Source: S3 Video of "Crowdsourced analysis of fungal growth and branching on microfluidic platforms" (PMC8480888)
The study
Several labs grew filamentous fungi in identical microfluidic devices with straight channels and three maze designs (honeycomb, square, boomerang), filmed them on identical small automated microscopes, and compared hyphal growth velocity, branching and time to cross the mazes.

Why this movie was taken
It is one of six example movies, showing two fungi in each of the three mazes. Here wild-type Trametes versicolor, a basidiomycete collected from a tree stump, is in the square maze, where channels run at right angles around square blocks and force 90-degree turns. Hyphal fragments were loaded in the device's central chamber in YM medium and incubated 16-20 h at 30 °C before recording. Single grey transmitted-light view, no fluorescent marker. Frames are 15 min apart; the printed clock, apparently hours:minutes, runs from 00:00 to 06:45. The caption sets time zero at the frame where the hypha enters the maze. The patterned layer is 10 µm high; no scale bar is printed and the magnification of this movie is not stated.

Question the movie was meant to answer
How do the hyphae grow, turn and branch in a maze of right-angle channels, which paths do they take, and how long does it take?

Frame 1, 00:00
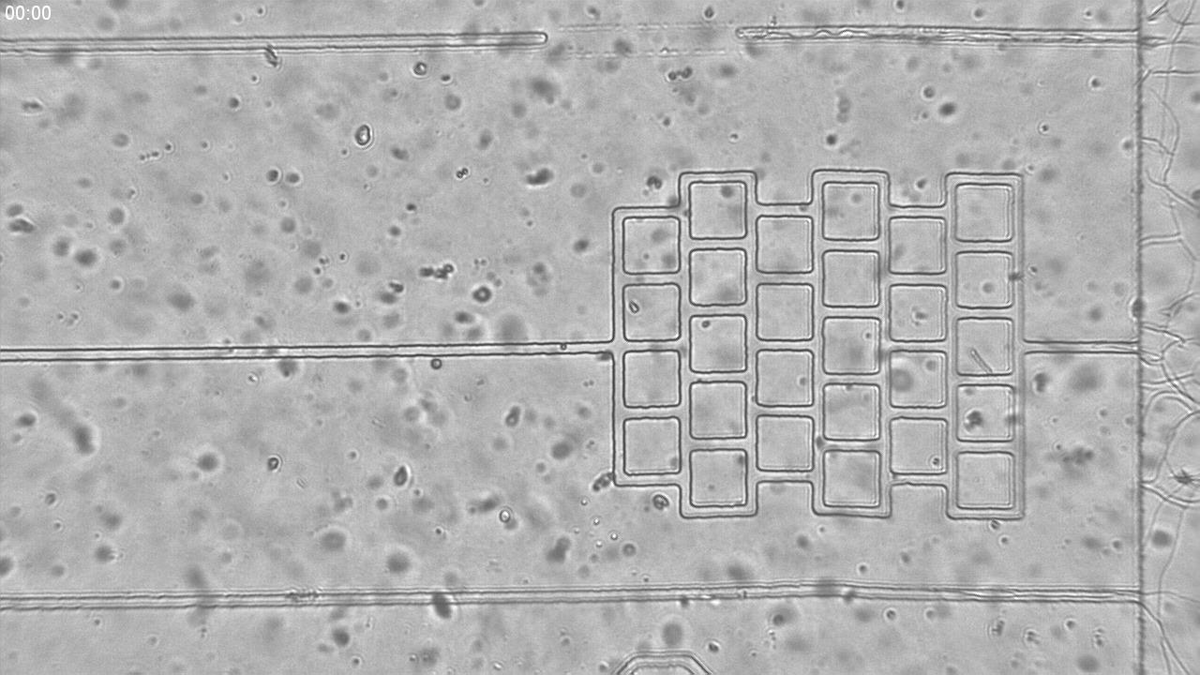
Trametes versicolor, a white-rot wood fungus, explores space with hyphae, walled tubes that lengthen only at the tip. In filamentous fungi generally, vesicles carried along the cytoskeleton gather at the apex, in a cluster called the Spitzenkörper, and deliver membrane and wall-building enzymes there, while turgor stretches the soft new wall. Older walls stiffen, so a hypha changes course by redirecting its apex and adds new fronts by branching. In wood this lets the mycelium thread through narrow cell cavities and pits, and the maze imitates that confinement. Each block forces a right-angle choice, testing whether a tip keeps its original heading after a turn, and whether contact with a wall, or a junction, is associated with branching.

At time zero the colony is established in the loading chamber, where curved, branched hyphae reach the chamber wall after overnight growth. Several converge around the mouth of the entry channel, and one has already grown into it, with its tip a little less than halfway to the lattice. The lattice shows no hypha, so its passages are still unexplored. The caption's maze entry therefore means entry into this lead-in channel. A sinuous hypha already fills the dead-ended straight channel nearby, and another hypha is partway along the straight channel on the maze's other side.

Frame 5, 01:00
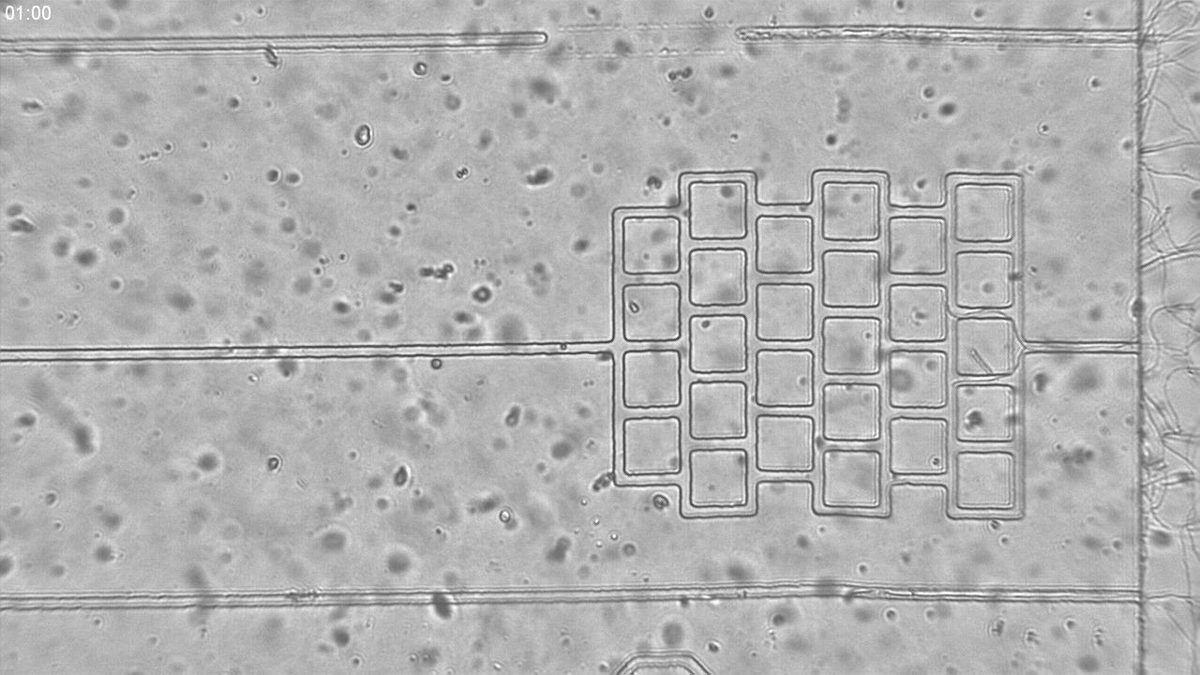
Trametes has now entered the lattice and is exploring both routes around the block facing the entry channel. The lead-in reading of time zero holds, since growth reached the lattice only by 00:30. One hypha then left the channel mouth diagonally toward one corner of the block. By 00:45 a second arm had taken the opposite side, and by 01:00 the first had reached the next cross-channel while the second trailed in its passage.

The two arms diverge at the channel mouth, just before the block face. The fork probably formed when the apex left its channel or met the facing wall. Neurospora apices split on near-orthogonal collision, and hyphae squeezed through very tight channels branch where the confinement ends [PMC6613077]. Two hyphae sharing the lead-in could look the same, because their walls overlap there.

Both arms turned into the first passage that restored the colony-outward heading instead of continuing along the outer channel. That fits directional memory, perhaps from a Spitzenkörper held off-centre by the wall, although a tip sliding around a corner could take the same path.

Behind them, the chamber network has thickened only slightly.

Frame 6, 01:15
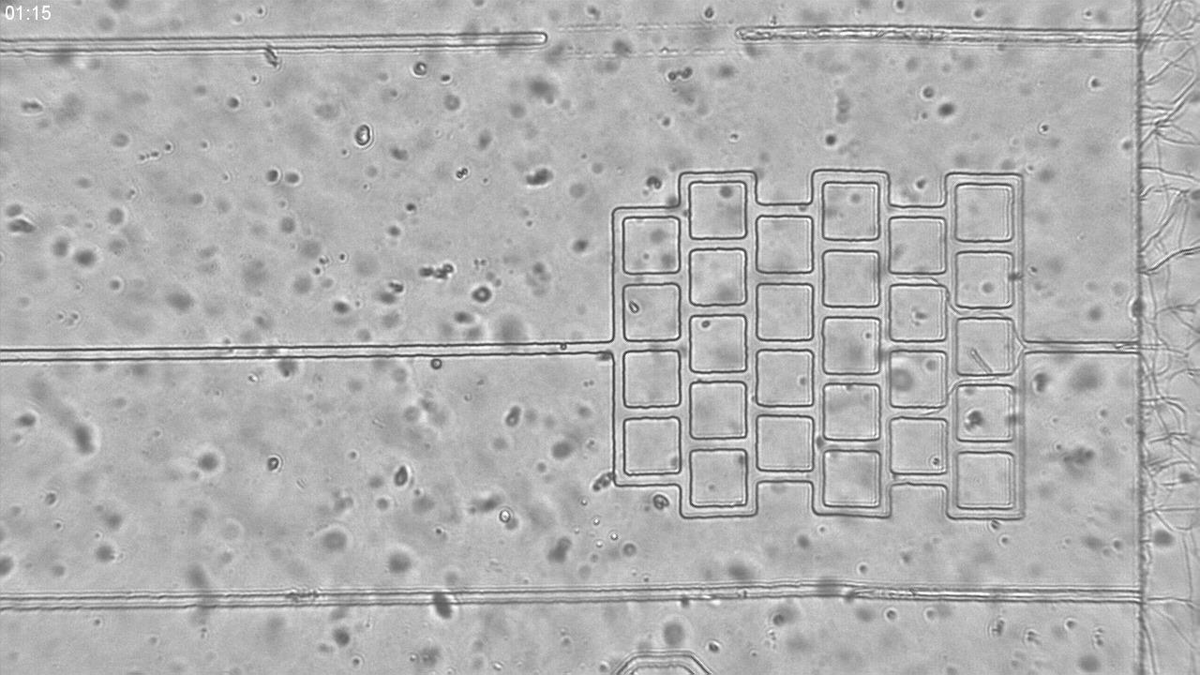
Both leading hyphae have solved a second junction, and each turned the same way it turned first. The upper arm, already bending outward at 01:00, rounded the corner of the second-row block and has nearly crossed the passage beyond. The lower arm left its passage, turned outward in mirror image and is partway along the matching one. Each advanced roughly one block width in 15 minutes, so neither seems to have paid a large time cost for cornering.

Repeating the diagonal course strengthens the case for directional memory: each apex probably kept its oblique heading while walls deflected it. Mutual avoidance between sister tips could also drive them apart, and two matching choices could still be chance. Neither arm shows a fork at this junction, so meeting a block face does not by itself trigger visible branching right away.

In the lead-in mouth, a blunt new profile is probably a follower hypha entering from the chamber.

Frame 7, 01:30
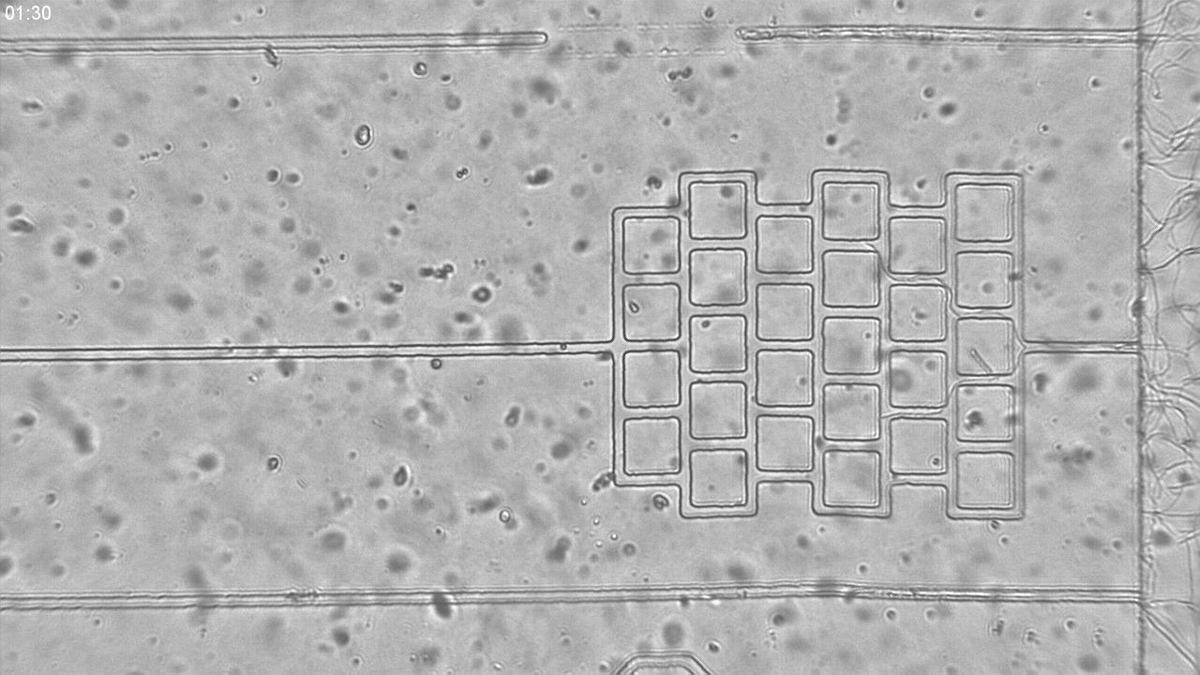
The upper arm of Trametes has made a third outward turn: its apex bent along the second cross-channel, cut diagonally around a block corner and is now just inside the next passage forward. Alternating deflection along walls with a return to the oblique course fits directional memory, and this third matching choice makes chance less likely. Corner-guided sliding and avoidance of the sister arm remain possible, though avoidance must now act across a wider gap.

The lower arm has only finished its passage, reaching the cross-channel, so its third choice is still open. The upper arm kept its pace of about one block width in 15 minutes, while the lower gained little more than half of that, so the two are beginning to separate. The path behind each stays fixed, as expected of tip growth. Neither shows a new fork, so apical growth is outpacing branching here.

In the lead-in, the blunt profile itself holds its place near the chamber, but new hyphal outline has appeared ahead of it. A follower is therefore probably advancing toward the lattice. Meanwhile chamber hyphae gather more densely along the wall.

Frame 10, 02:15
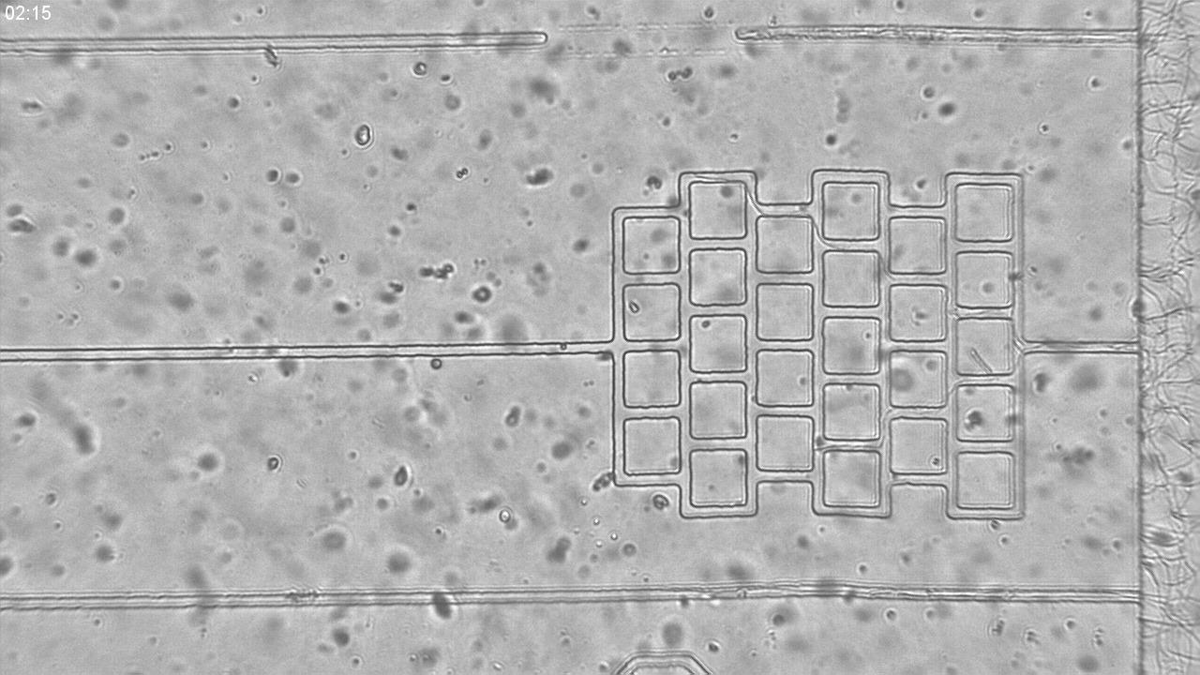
The leading Trametes apices are still spreading outward through matching turns, and the upper arm is pulling ahead. Its tip crossed the passage it had just entered, turned outward and crossed the lattice's edge passage by 02:00, then rounded another corner. By 02:15 it has nearly crossed the outermost passage, alongside the penultimate row. It gained more than one block width in each 15 minutes, so cornering costs it little. This unbroken series of outward turns further favours directional memory, and the outer wall now leaves it no outward choice.

The lower arm also made its third outward turn and crossed the passage beyond, but at about half that rate, with its slowest intervals around junctions. Slower cornering could explain this, or fewer vesicles at its apex; neither can be seen directly.

Behind them, a follower ran along the lead-in and met the first block by 01:45. By 02:00 a new apex was growing outward along the outer channel that both leaders had left, probably this follower redirected by the wall or a branch from it. At the upper hypha's second junction a small knob has appeared by 02:15, probably a lateral branch starting, though a follower's tip could look similar. The chamber mycelium is becoming a mesh, so exploration and infilling proceed together.

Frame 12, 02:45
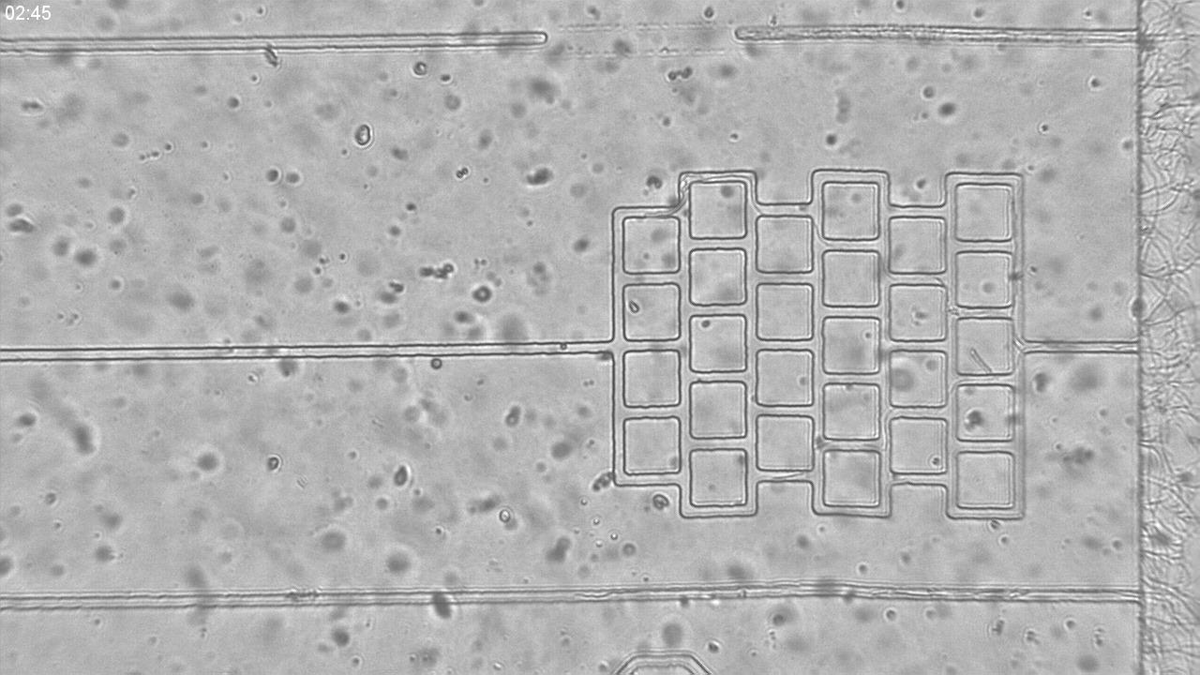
The leading Trametes apex has met the lattice's outer boundary and been turned inward by it. The upper arm finished the penultimate row's edge passage by 02:30 but gained only a fraction of a block width there, then bent around the boundary's stepped corner. By 02:45 it was more than halfway along the last row's edge passage, back at full pace. Because the wall removed the outward choice, this inward turn does not contradict directional memory, and the brief slowing suggests the apex had to redirect at the wall.

The lower arm made its fourth outward turn and now lies across the edge passage on its own side. It still trails, but its mirror-image course strengthens the case for a persistent heading in both apices.

Behind them, the later hypha has kept extending along the outer channel skirted by both leaders. Later tips thus need not repeat the leaders' choices. The knob at the upper arm's second junction is darker but still compact, with no clear new path leading from it, so it may be a branch that has not yet begun to run. The mycelium is beginning to fill in routes behind its front.

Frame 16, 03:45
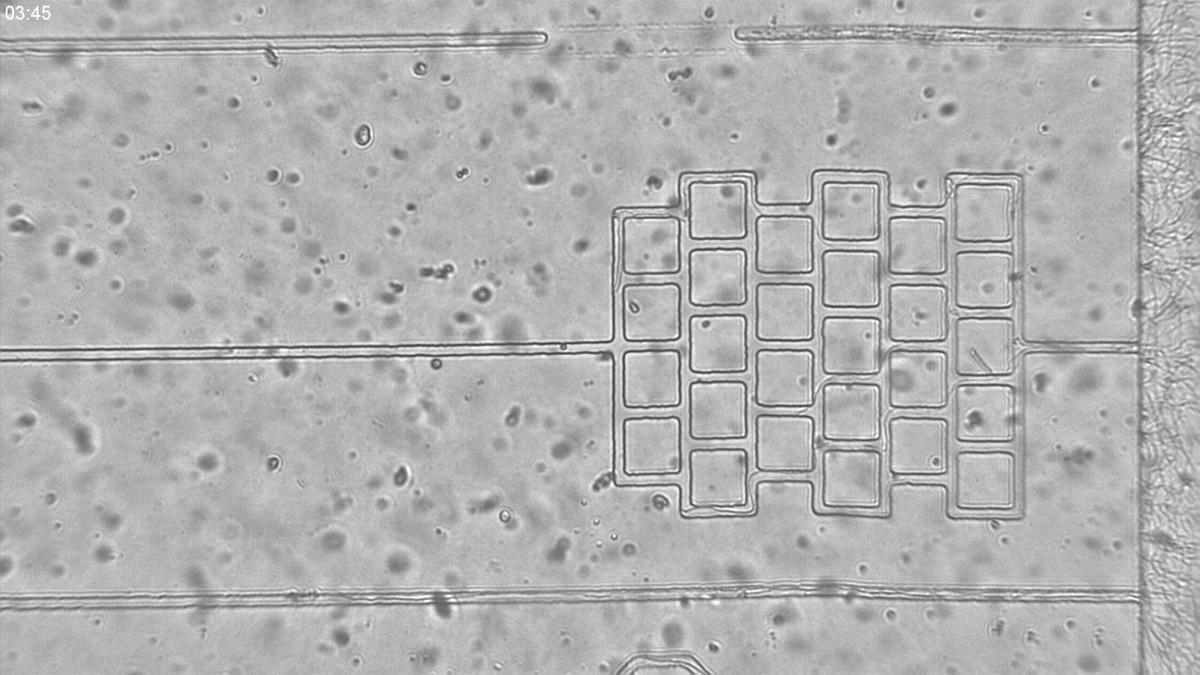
Trametes is exploring on at least four fronts, and its apices pause where they run head-on into the boundary's corners. The upper leader reached the last row's far corner by 03:00, gained almost nothing until 03:30, then turned inward and covered about one block width of the final cross-channel by 03:45. The lower leader rounded its own stepped corner, reached the far end of the penultimate row's edge passage by 03:30 and was still held there at 03:45. The outer-channel hypha crossed the first row's edge passage, slowed at its end around 03:15-03:30, then entered the second row's edge passage by 03:45.

Past these corners the outline is kinked or doubled, so an apex may have split or rebuilt there. In Neurospora, near-orthogonal contact collapses the Spitzenkörper and splits the tip [PMC6613077]; neither structure is visible here.

The knob at the upper arm's second junction has become a true running hypha. From 03:00 it grew toward the midline, crossed it, and stepped through central passages in a straight diagonal toward the lower side, reaching the fourth row by 03:45. Its direction is opposite to its neighbour's but just as steady. Persistence of heading, rather than a fixed outward bias, fits both. Its pace matched the leaders', so several apices are being supplied at once.

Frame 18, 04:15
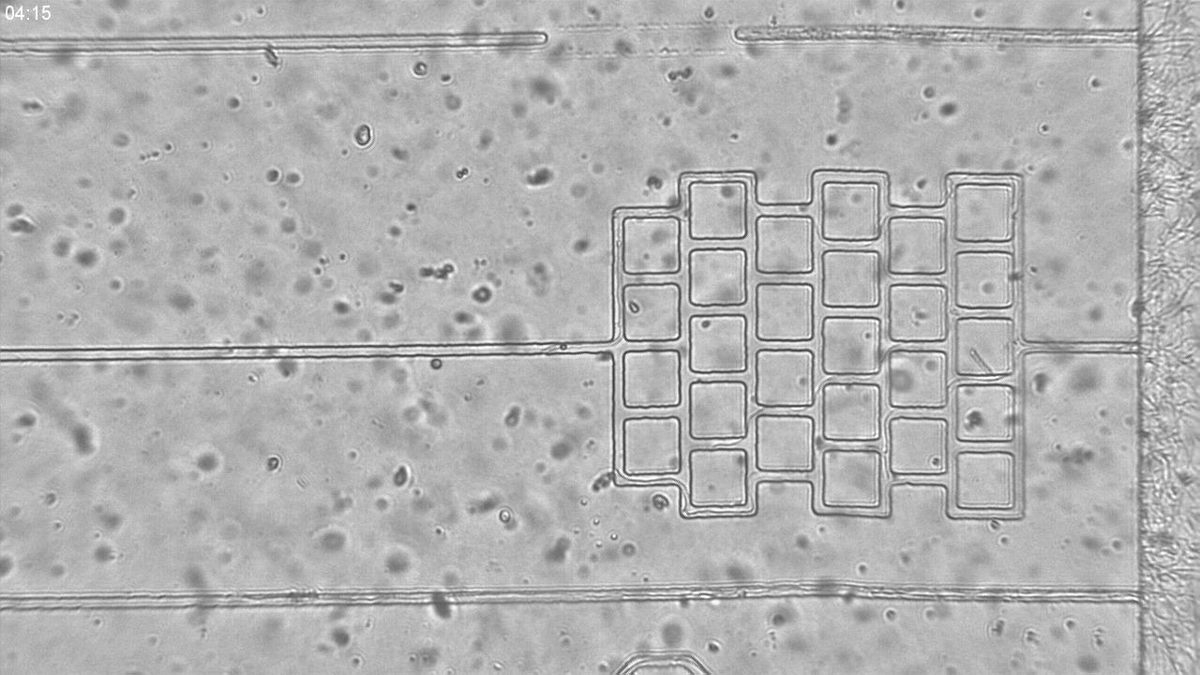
Trametes has crossed the maze: the upper leader ran down the final cross-channel, bent into the exit mouth at 04:00, and by 04:15 lies about one block width inside the exit channel. Counted from the clock's zero, when this hypha's line was in the lead-in, the journey took about four hours, including roughly half an hour held at the last corner.

The lower leader has left its own corner, turning inward by 04:00 and crossing the last row's edge passage to the final cross-channel by 04:15. Its delay was therefore temporary too, as an apex regained growth or a new one took over.

The central diagonal hypha keeps stepping toward the lower side and is now inside the penultimate row. The outer-channel hypha, once turned inward by the boundary, has also kept that heading: it left the second row's edge passage inward and by 04:15 had run along a third-row passage already occupied by the upper leader. An occupied passage does not repel it, which weakens avoidance as the explanation for the turns.

On the lower arm's old route, a follower or branch entered from the channel mouth and crossed the first-row passage by 04:15. A short new branch also extends outward from the lower hypha's second bend. Infilling and exit thus proceed together.

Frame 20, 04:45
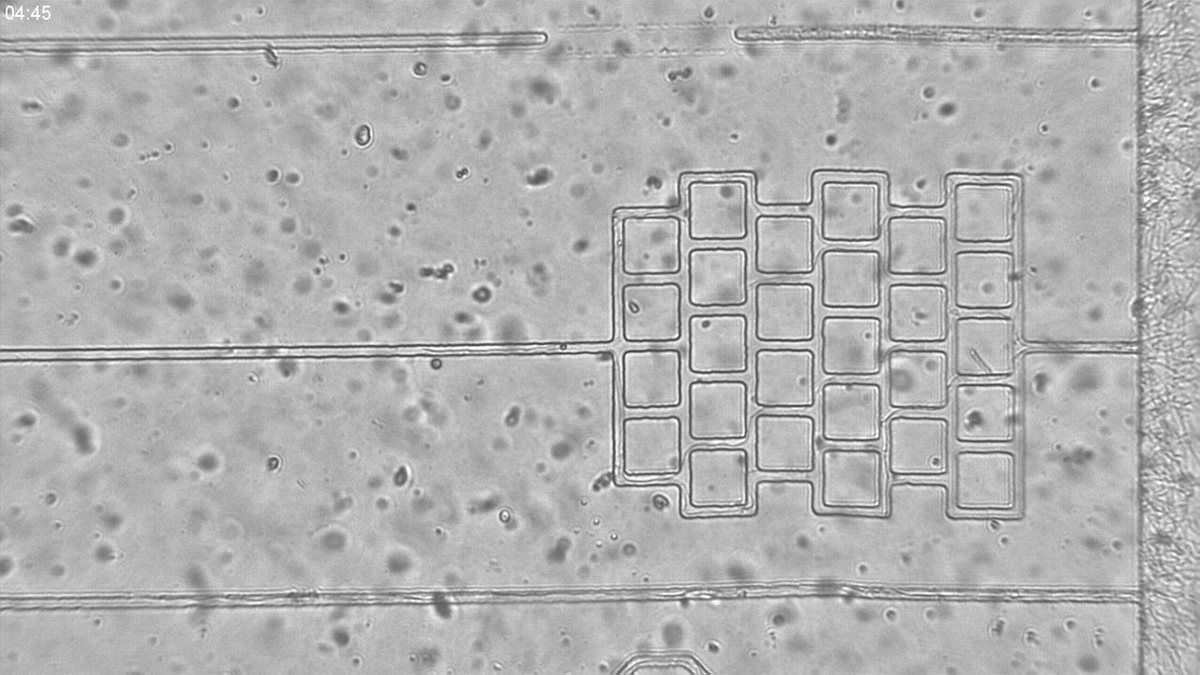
Trametes is gaining ground at its front and thickening its network behind. The upper leader keeps about one block width per 15 minutes along the exit channel and lies roughly three block widths past the lattice by 04:45. The straight channel has not made it faster than it was among the early corners.

The lower leader ran inward along the final cross-channel and reached the exit mouth by 04:45, about 45 minutes after its sister. Both mirror-image routes therefore lead across the maze. The central diagonal hypha has joined the lower leader's path in the last row's edge passage. The former outer-channel hypha continues inward and crosses the fourth row, so steady diagonals now run in both directions across the lattice.

On the lower arm's old route, the follower rounded the first-row corner and crossed the second-row passage to the next cross-channel. Its sequential advance makes a new hypha far more likely than a shift of focus. The side branch from the lower hypha's second bend has grown straight outward down the cross-channel to the boundary. On the upper arm's route, new outline is spreading along the first-row passage, probably another follower or branch. The dense chamber mycelium is the likely source of material for these fronts.

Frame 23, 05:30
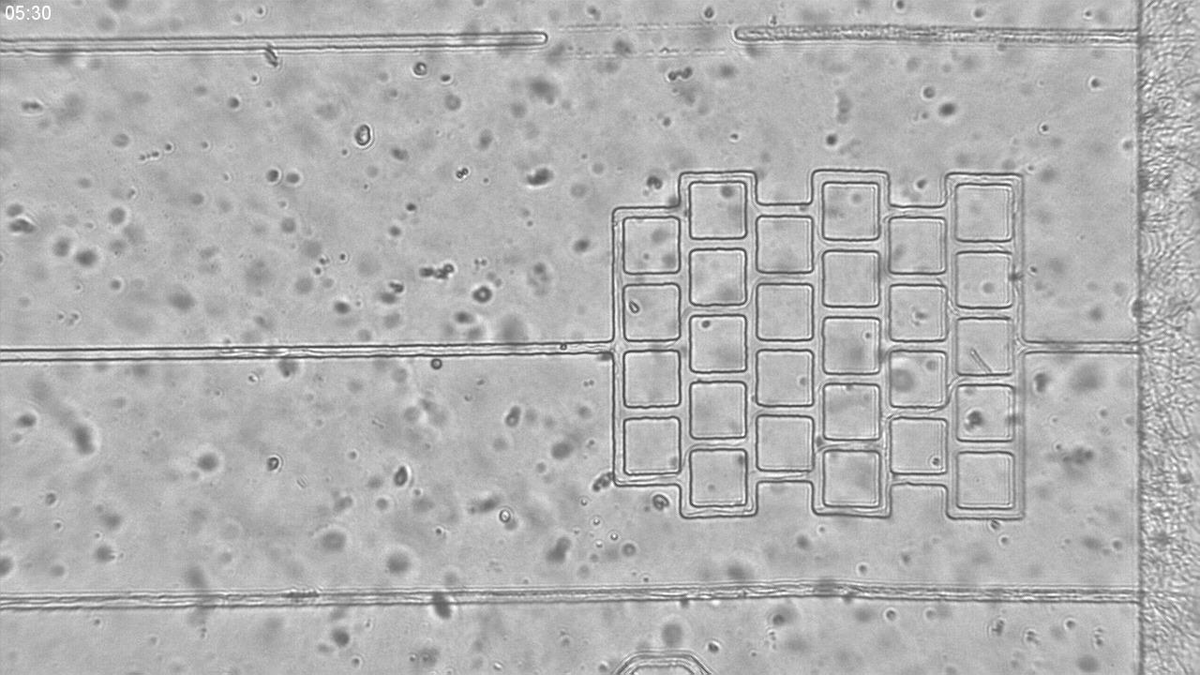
Trametes is extending almost everywhere at once. The leading hypha is about six block widths down the exit channel by 05:30, still at its early pace. A second front has followed it into the exit since 05:00, shortly after the lower leader reached the mouth, so that arm has probably left the lattice too. Sharing one narrow channel has not visibly slowed either.

On the lower arm's old path, the follower repeated the leader's turns one by one and by 05:30 had crossed most of the fourth row's edge passage. A later hypha behind it has reached the second cross-channel and has not yet chosen a side. The outward side branch turned forward along the third row's edge passage and by 05:30 met the far corner, the kind of place where earlier apices paused.

The former outer-channel hypha kept its inward diagonal through the penultimate row and is now entering the last row level with the exit. On the upper side, one slow hypha follows the leader's route around the first-row corner, gaining well under half a block width per 15 minutes. Another ran along the outer channel and has just turned into the neighbouring first-row passage.

So later apices partly retrace old routes and partly open new ones, which probably spreads absorptive surface.

